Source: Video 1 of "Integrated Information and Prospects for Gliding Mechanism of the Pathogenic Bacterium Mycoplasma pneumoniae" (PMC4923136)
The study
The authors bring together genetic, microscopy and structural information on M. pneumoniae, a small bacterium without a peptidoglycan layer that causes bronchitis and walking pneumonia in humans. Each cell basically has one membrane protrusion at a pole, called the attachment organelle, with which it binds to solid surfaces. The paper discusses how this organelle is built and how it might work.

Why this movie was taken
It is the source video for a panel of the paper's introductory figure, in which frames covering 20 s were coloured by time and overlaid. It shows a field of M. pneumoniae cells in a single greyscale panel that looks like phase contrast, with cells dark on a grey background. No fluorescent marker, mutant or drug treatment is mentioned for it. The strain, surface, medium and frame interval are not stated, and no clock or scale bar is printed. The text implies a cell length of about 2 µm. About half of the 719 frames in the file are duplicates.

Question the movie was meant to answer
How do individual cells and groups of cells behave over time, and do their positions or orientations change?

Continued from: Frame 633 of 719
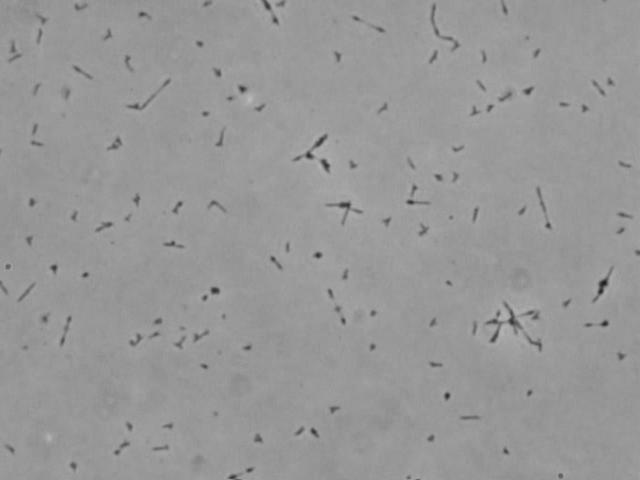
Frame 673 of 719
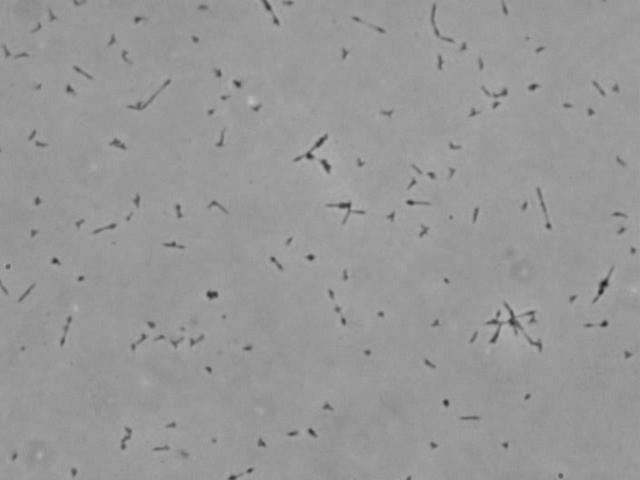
Surface capture probably succeeds again: below the thread near the upper left corner, a blurred *M. pneumoniae* body sharpens about midway and stays in focus to the end. A body had been sharpening and blurring at this spot before, so this is probably the same cell finally taking hold after several failed approaches. Enough adhesin bonds have probably formed to hold it, though gliding is not yet shown.

Meanwhile, attached cells build contacts. The small cell beside the dark compact body closes the last gap by mid-interval, and the two remain together as one wide body. At the bottom left, a neighbour meets a pair end to end, forming a zigzag chain, and two members of the upper-right group join as a curve. The hooked cell in the lower-left group opens straight early, probably at a flexible joint.

Other contacts fail. The short cell at the foot of the upright thread separates, so the previously persistent contact was still temporary. The upper arm of the dumbbell-like thread right of centre comes away about midway and heads toward a neighbour, probably by its own gliding. The star's core still holds.

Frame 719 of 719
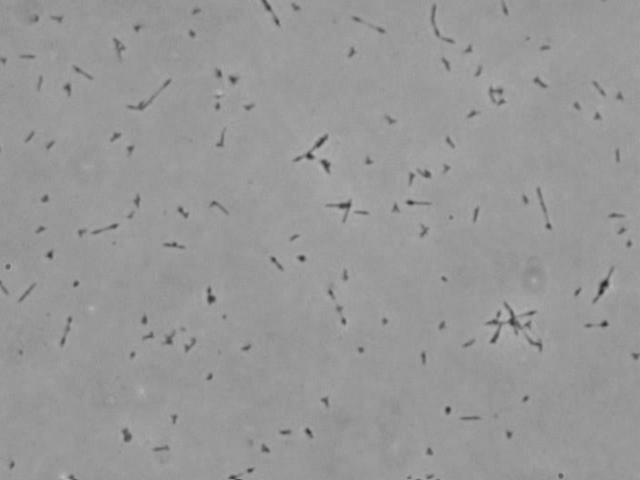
Contacts between *M. pneumoniae* cells hold through turning as well as pulling. The wide body left of centre gradually becomes upright: its small member ends above the dark one, which barely shifts and stays sharp. Probably the small cell glides around an adhesive contact while its partner remains anchored.

Other joints fold. The zigzag at bottom left collapses early into a compact body, and the upper-right curve curls into a near-ring with the cell below it. Near the upper left corner, two short cells meet as one branched body.

Partings continue alongside. On the left, the stacked pair opens early and keeps separating while both cells stay in focus, and the left-hand pair of the lower-left group splits. The long threads and the star's core hold their places and headings.

Across the movie, single cells move and reorient independently, while assemblies stay put, bend or break, probably because their members' pulls and anchors oppose one another. Chain formation by encounter is visible; division is not established.

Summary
*Mycoplasma pneumoniae* has no wall. In other work, adhesins on a polar attachment organelle bind the surface, and the organelle pulls the cell along. The movie has no clock, so times are frame numbers. By frame 39 many short cells had moved on independent headings while staying in focus, which fits gliding; turning was clear by 73. Motile cells covered about one body length per 65 frames, in all directions. A suspended cell settled by 147 and moved while bound by 185, whereas many other visitors blurred away. Gliders met, sometimes forming chains (by 107 and 223), and parted again. Straight rods and cluster cores stayed put, but some assemblies were slowly drawn out: the lower-left thread became about 60% longer by 107, and the bent chain unfolded. Abrupt failures came in the intervals ending at 263, 343, 377, 447, 561, 599 and 633, often leaving both pieces near their old places. This suggests that opposed pulls and anchors hold assemblies under tension until a weak link fails. The piece freed from the bent chain moved as a unit by 303, lifted at one end and resettled by 409, was drawn out again and broke by 561. The star-shaped cluster exchanged outer members, but its core held to 719. The pulling mechanism and leading pole were not resolved.

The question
The movie clearly shows that positions and orientations change. Short single cells shift and turn independently (frames 1 to 39, 73, and 185 to 525), while fixed rods and cluster cores in the same field rule out flow or drift. Groups mostly keep their place but lengthen, hinge, recruit, lose members or break (107, 263, 377, 525, 561); the piece freed by 303 shows that a group can also travel. The answer is partial on cause. Gliding is the best reading, because tracks are nearly straight over several frames rather than random, but pivoting or tethered Brownian motion could explain some turns. Without a frame interval or scale, absolute speeds cannot be given, and for most threads division cannot be told from broken adhesion.

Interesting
1. Threads lengthen, then part abruptly with recoil (263, 377, 561). Two links that failed had formed by encounter within the movie (the dumbbell-like thread's arm, joined by 107 and lost by 447; a pair met by 485 and parted by 599), so gliding cells probably pull hard enough to break adhesive contacts. Whether other links were division bridges is open. I am fairly confident of tension, less of the link. Membrane and P1 labelling with faster imaging, plus a gliding-deficient but adherent mutant, would test this.

2. Several isolated straight rods keep place and heading from 1 to 719 amid moving short cells, and one such rod split into two cells by 185. In other work, *M. pneumoniae* cells stop gliding while the organelle duplicates (PMC2759538), so they may be dividing cells; organelles pulling in opposition or non-motile cells are alternatives. The immobility is clear; the cause is a guess. Fluorescent organelle proteins and longer tracking through division would separate these.

3. Most suspended visitors leave, while few stay (147, and probably 673 after repeated approaches), and a tethered end or member can lift and return (409, 561). Stable capture may need the organelle to face the surface and enough bonds to form. I am moderately confident of the low capture rate, less of the cause, since a visitor's viability is unknown. Varying sialylated ligand density, blocking P1 with antibody and tracking organelle orientation would test it.

